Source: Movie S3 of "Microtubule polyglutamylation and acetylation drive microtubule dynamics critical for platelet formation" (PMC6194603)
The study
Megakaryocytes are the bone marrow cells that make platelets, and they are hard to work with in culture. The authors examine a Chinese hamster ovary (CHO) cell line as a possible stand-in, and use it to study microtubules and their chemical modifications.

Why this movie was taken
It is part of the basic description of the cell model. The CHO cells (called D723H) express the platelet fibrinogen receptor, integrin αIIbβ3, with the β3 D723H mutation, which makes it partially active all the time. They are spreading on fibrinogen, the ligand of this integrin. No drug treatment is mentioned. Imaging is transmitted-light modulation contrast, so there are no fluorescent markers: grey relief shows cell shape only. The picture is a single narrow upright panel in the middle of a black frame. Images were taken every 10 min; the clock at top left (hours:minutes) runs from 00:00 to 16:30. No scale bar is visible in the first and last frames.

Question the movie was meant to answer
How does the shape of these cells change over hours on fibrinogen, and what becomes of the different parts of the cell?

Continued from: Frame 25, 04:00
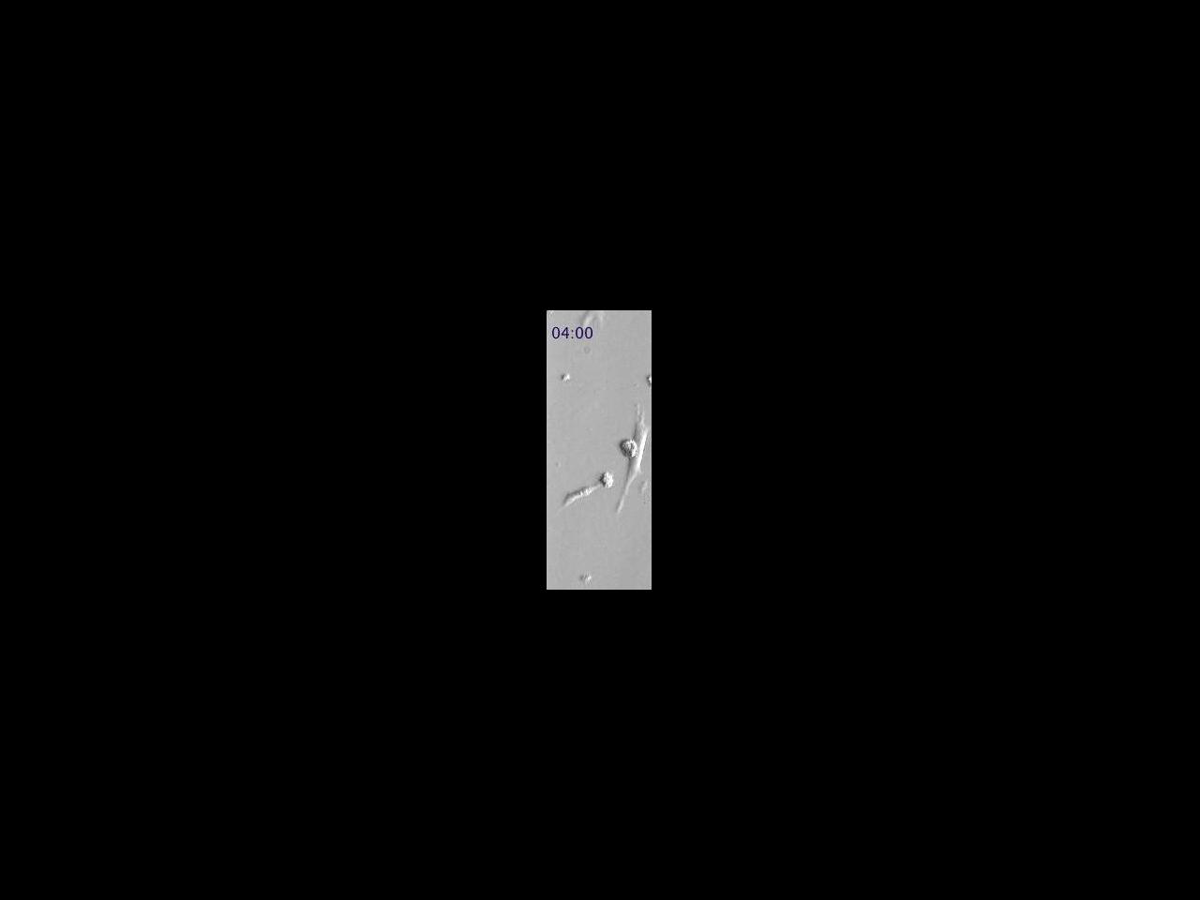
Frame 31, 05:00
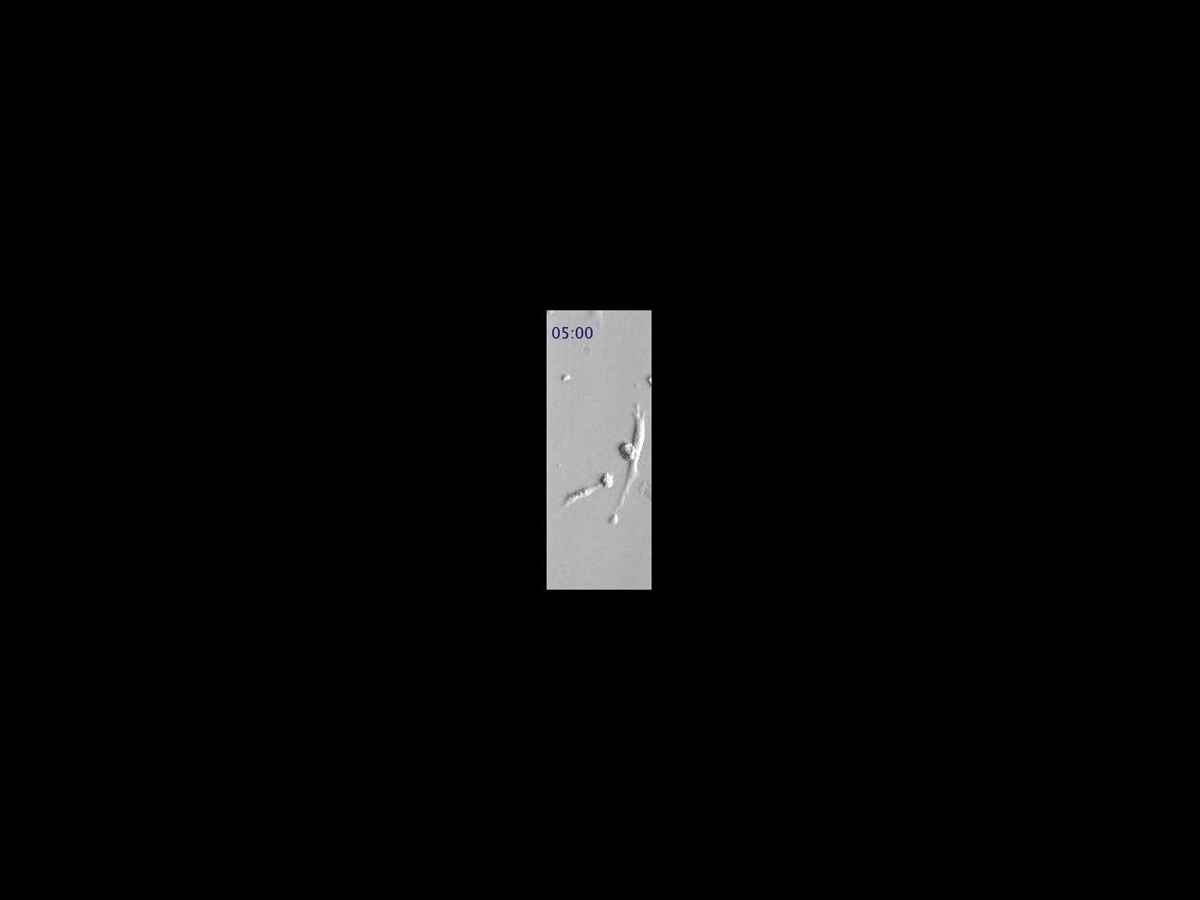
The upper flattened cell is building a swollen end on its rear process, closer in shape to a proplatelet tip than the earlier knob, which flattened out. A small bead forms at the tip by 04:10, enlarges almost in place until about 04:50, then moves slightly outward as a rounded bulb on a thin neck. Cytoplasm is probably flowing into the tip faster than it spreads on fibrinogen. In stained D723H cells a microtubule ring lies at the tips of such extensions (PMC7589885), so coiled microtubules may be shaping this bulb, but weakened adhesion and cortical tension could also round it up. The bulb remains connected.

The cell's opposite end consolidates: its beaded thread gives way to short prongs on a thicker arm, weakening my idea that this end was draining. The flank corner also smooths, so the cell becomes a more uniform strand.

The lower spindle stays rough. Both compact bodies barely change position and neither spreads; the lower one also keeps its surface knobs unchanged, which looks inert rather than actively blebbing. The granular patch beside the upper cell looks broader by 05:00, but its origin is unclear.

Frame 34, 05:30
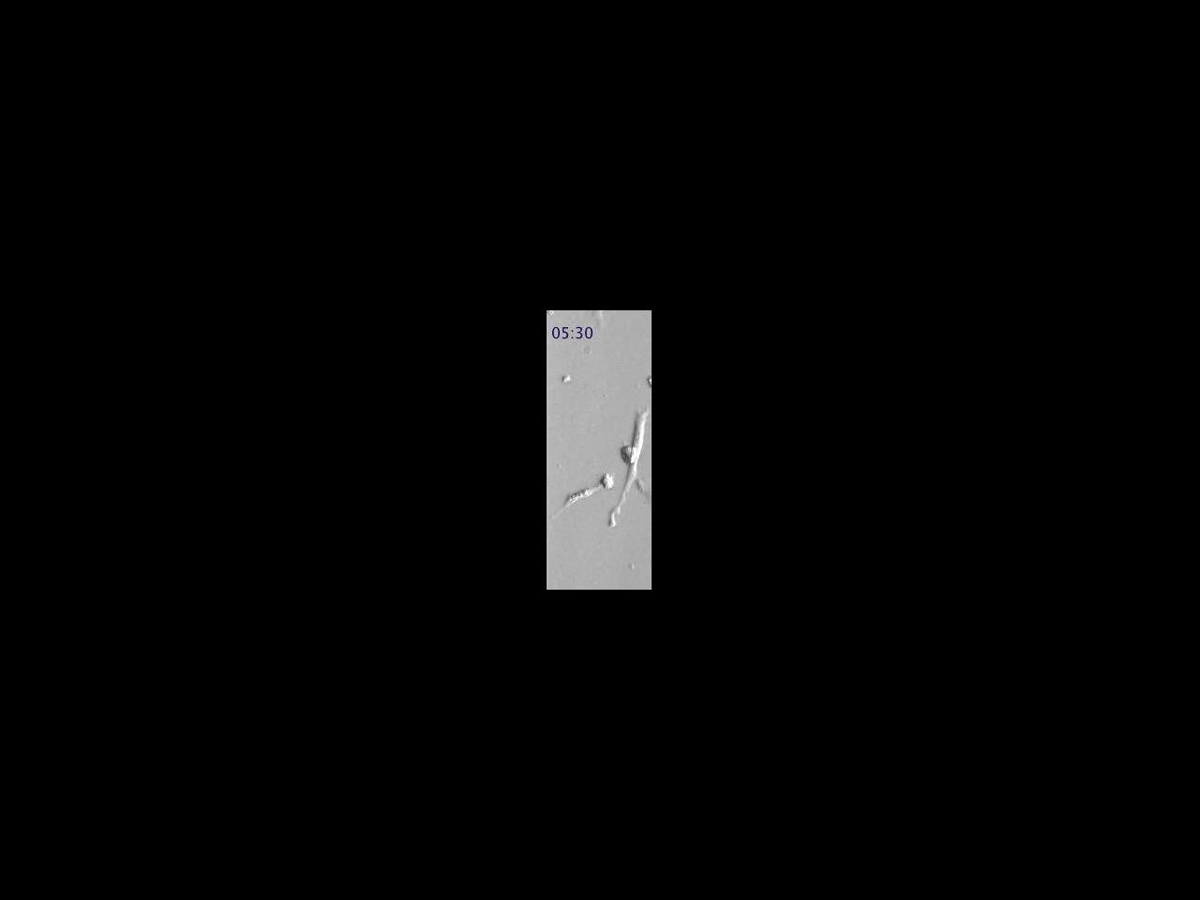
The upper cell's rear process is now forming swellings in series. The end bulb broadens and edges outward by 05:10, a second swelling appears on its neck by 05:20, and by 05:30 this one has grown while the end has narrowed into a bent, finger-like tip. Cytoplasm is probably redistributing between the two, perhaps because the tip has gained new adhesion to fibrinogen. The beads resemble a proplatelet in outline, but uneven cortical tension could also make them. The bulb stays attached, so an elongated body seen nearby only at 05:20 is probably drifting material. At the other end, the prongs resolve into one arm by 05:30, and the compact body overlaps the strand more.

The lower spindle's trailing point slowly lengthens again while its main part stays rough, so protrusion and cortical contraction coexist.

The granular patch sharpens into a tapered strand running from the field's edge toward the upper cell's flank, so it may be a neighbour's process rather than torn cytoplasm, as I suggested earlier.

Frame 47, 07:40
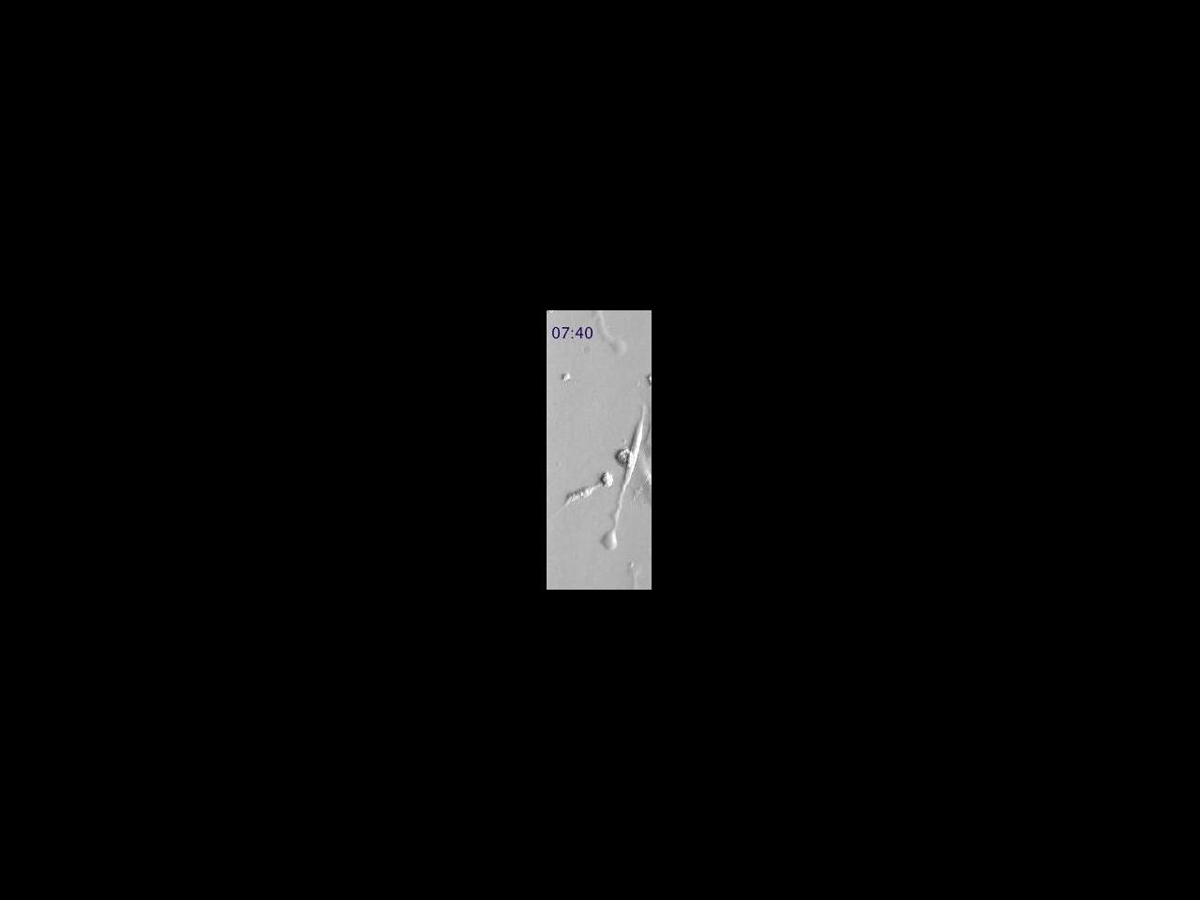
The upper cell has turned its unstable rear tip into one large terminal swelling that travels outward on a lengthening shaft. The end rounds into a bulb at 05:40–05:50 and is drawn into a narrow point by 06:00, while the process briefly splits just behind it. At 06:30 a new swelling forms behind the old tip, and by 06:40 the old tip has merged into it. This single bulb enlarges to about 07:10 and advances steadily while the shaft behind it slims. In megakaryocytes, sliding microtubule bundles push proplatelets out, and D723H extensions contain microtubules and actin (PMC7589885), so both a microtubule push along the shaft and actin pull on new adhesions at the tip could carry the bulb. Steady advance weakens my idea that the end merely rounded up after losing adhesion. The bulb remains attached.

The neighbour at the upper margin also extends a thin process, bulb-tipped by 07:30, so this shape is not peculiar to one cell. A broad, flat neighbour spreads in beside the upper cell.

The upper compact body crosses over the strand, then returns to its flank, which suggests loose attachment or a separate cell. The lower spindle changes little, apart from a shorter trailing point.

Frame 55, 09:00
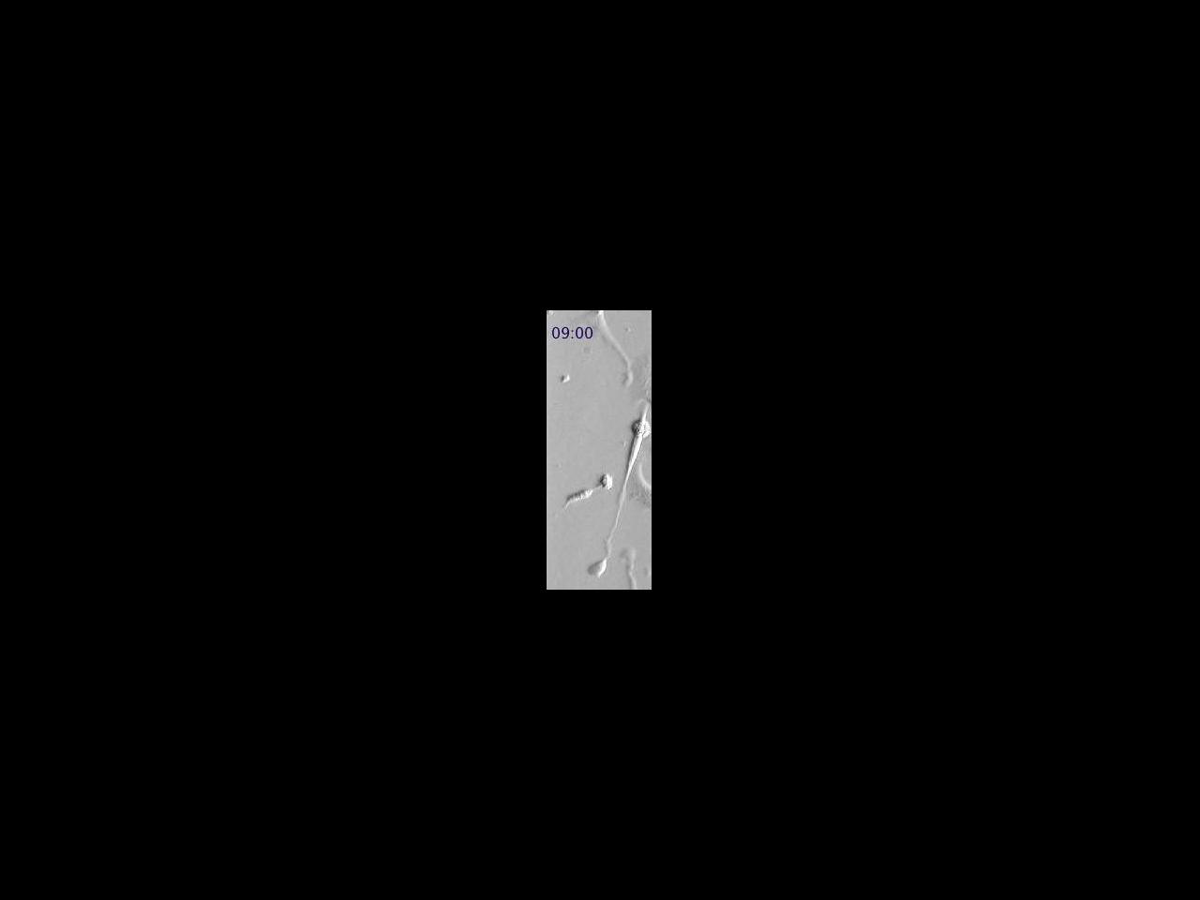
The upper cell is now elongating mainly at its bulb-tipped end: the bulb advances steadily while the thick middle of the strand stays nearly in place, so the shaft between them lengthens, slims and partly straightens. Microtubules may be pushing the shaft out while actin and fibrinogen adhesions pull at the tip; shape alone cannot separate them. The authors single out this swelling with an arrow at 08:00. From 08:10 the bulb stretches into an oval, then becomes a smaller, angled teardrop by 09:00, so some of its cytoplasm may be feeding the shaft or flattening. It remains attached.

The compact body slides steadily along the flank toward the opposite end, overlapping the strand by 08:40 and covering more than its own diameter by 09:00. Because the thick middle does not move with it, this favours a loosely held, separate cell, although transport over the strand's surface is possible.

The neighbour at the upper margin lengthens its process as its bulb shrinks to a hooked tip, and another process at the lower margin gains a swollen end. Terminal swelling is thus recurrent but reversible. The lower spindle barely changes.

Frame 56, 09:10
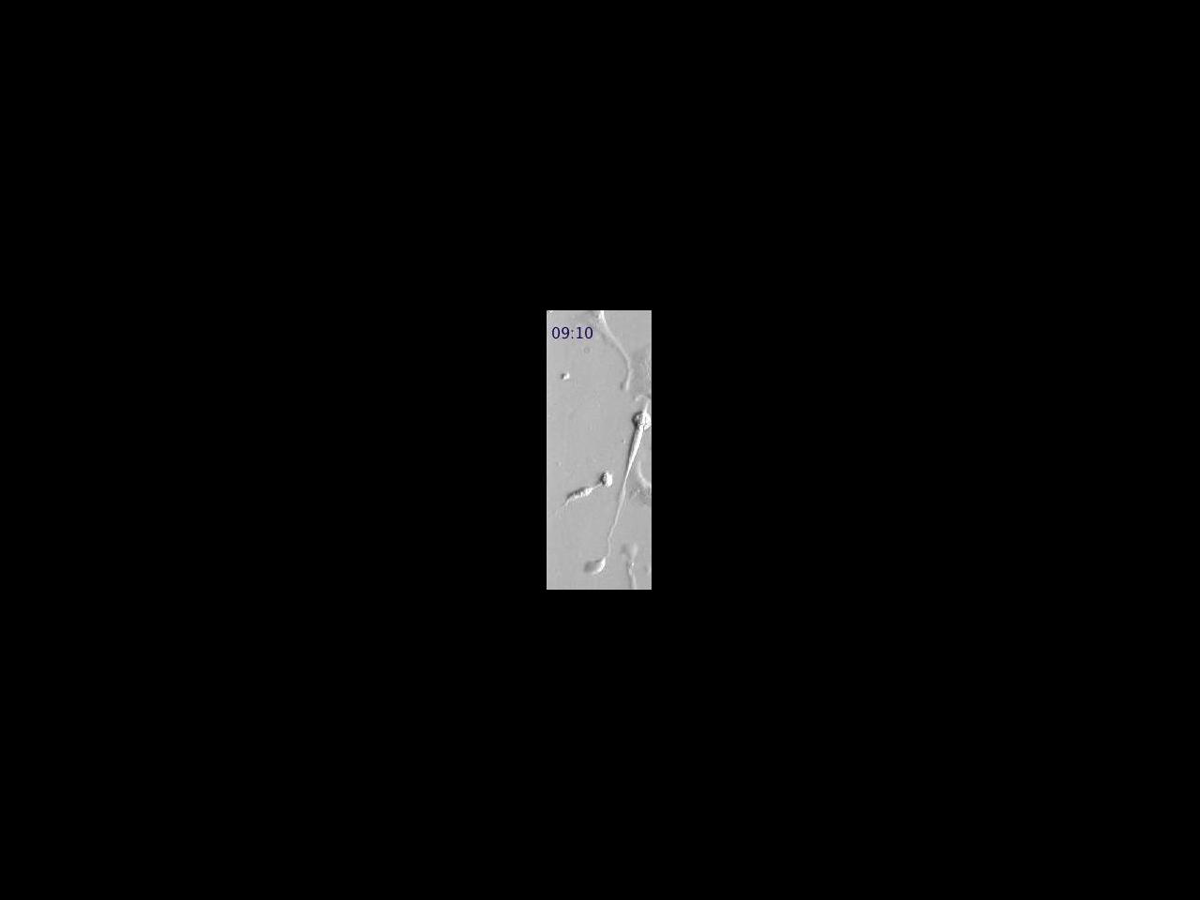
The upper cell's bulb has paused its outward advance and is reaching sideways, while the shaft's attachment point stays nearly in place. The teardrop broadens into an oblique oval with a softer, lower-relief outer edge, so its cytoplasm may be flattening onto fibrinogen as actin pushes toward a new side; the tip may be steering. The bulb stays attached.

The compact body slides farther toward the opposite end, by more than the slight drift of the whole field. The strand's thick middle appears to shift slightly the same way, so the body may be partly carried with it, although its larger displacement still favours sliding over the strand.

The neighbour at the upper margin lengthens its process as its hooked tip straightens, consistent with renewed tip protrusion. The process at the lower margin keeps its swollen end and shows a small, sharper nodule just behind it, perhaps local cytoplasm accumulation. The lower spindle barely changes.

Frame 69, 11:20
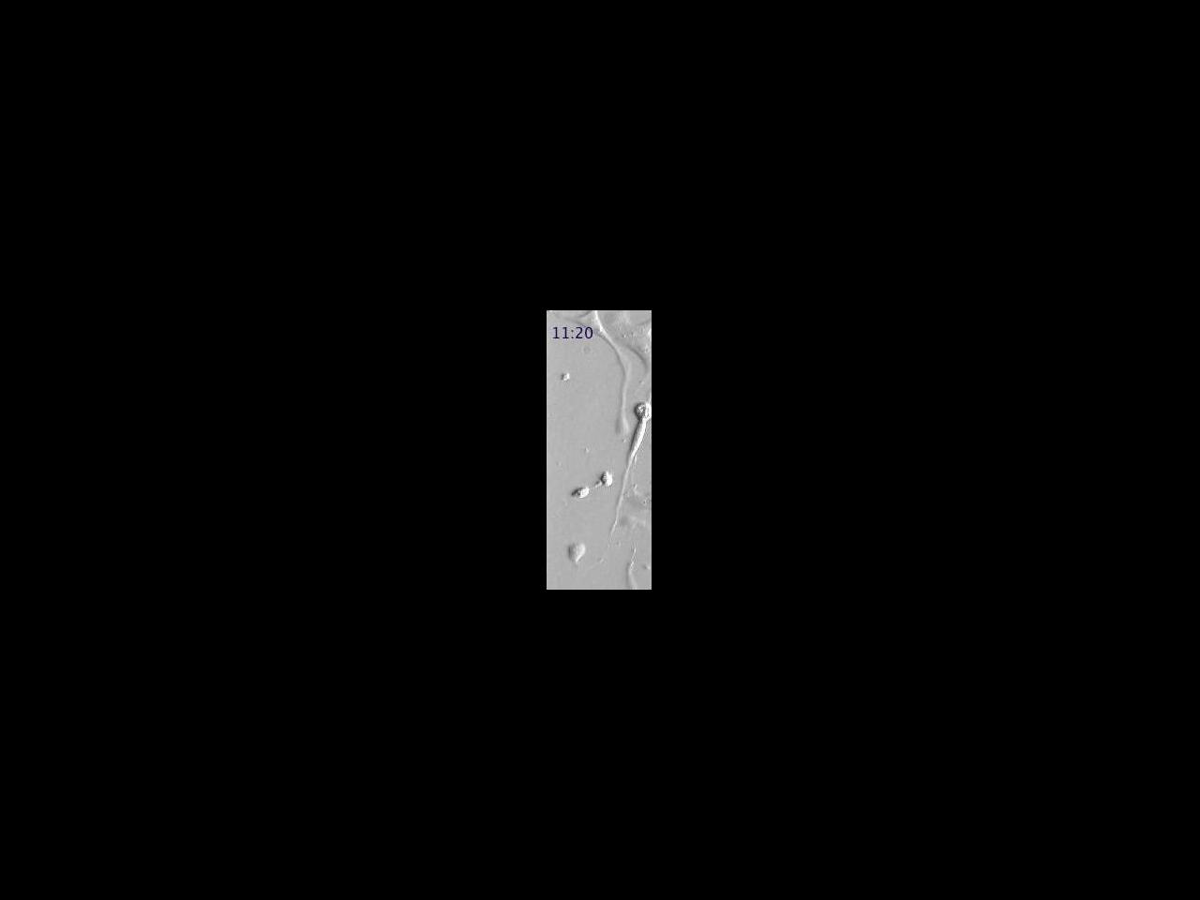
The upper cell has now shed its terminal bulb, leaving a separate cytoplasmic fragment on the fibrinogen. Its thick middle first moves away from the bulb, and the shaft near the bulb thins to a barely visible thread by 10:20. No continuous link can be followed at 11:00 or 11:20; only broken remnants lie along the old path. Opposing tension probably thins and breaks the shaft, though microtubule loss could contribute. The fragment keeps moving and changing shape, ending as a teardrop, so it probably retains working actin and adhesions. This resembles proplatelet release, but neither its contents nor platelet function is shown. The remaining shaft ends in a tapered tip.

The lower-margin process appears to shed its own end even earlier. Its swelling is drawn out on a slimming neck until 10:00, then rounds up at 10:10–10:20 with the process ending short of it. By 11:10 the lost part has flattened into a sheet beside the upper cell's shaft tip.

The lower spindle retracts its trailing point and rounds into an oval, tethered to its compact body by a thin, beaded neck, consistent with contraction. The upper neighbour keeps extending a broad-tipped process. The upper compact body reverses direction and moves back with the strand, making carriage by it more likely than independent sliding.

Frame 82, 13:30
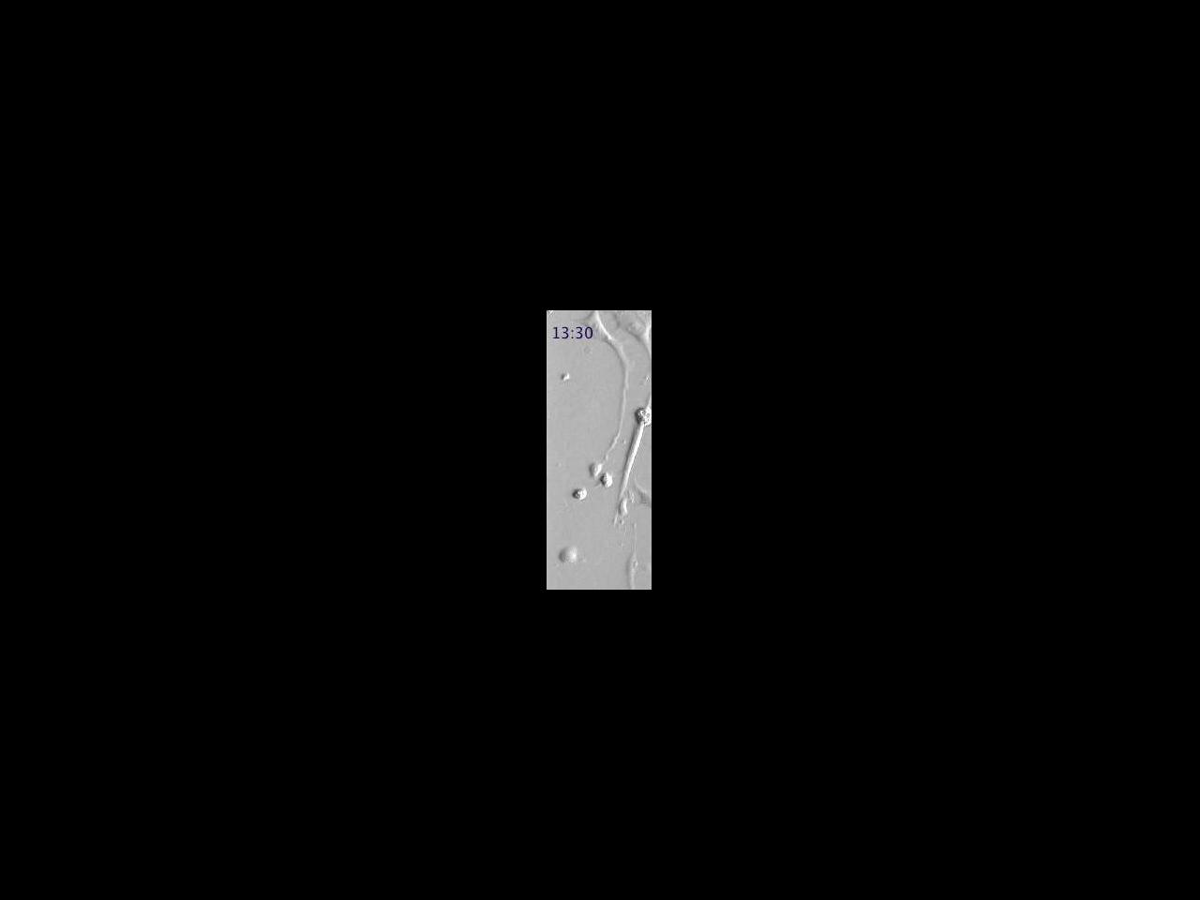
The neighbour at the upper margin is repeating the upper cell's sequence of elongation, terminal swelling and shaft thinning. Its bulb advances steadily and curves toward the lower compact body while the shaft slims. After 12:50 the distal shaft becomes finer and beaded, and by 13:30 the bulb is small and steep, with a link so faint that separation is possible but unproven. Tip traction against a fixed cell body may draw the shaft out, and microtubules may push or support it.

The shed fragment spreads into a ragged sheet by 12:50, then rounds into a smooth dome by 13:20, when the authors mark it with an arrow. Such reversible shape change supports working actin without the parent cell, although the final rounding could mean weakening adhesion.

The upper cell's strand thickens behind a shortened, frayed tip, so cytoplasm probably flows back into it after shedding. Beside that tip, the flattened sheet lost by the lower-margin process contracts into a small, steep body by about 12:00, so it too changes shape on its own. The lower spindle becomes nearly round and its neck largely disappears, consistent with detachment. D723H extensions can retract before cell death when microtubules are disturbed (PMC7589885), so a dying cell is possible here, though untested.

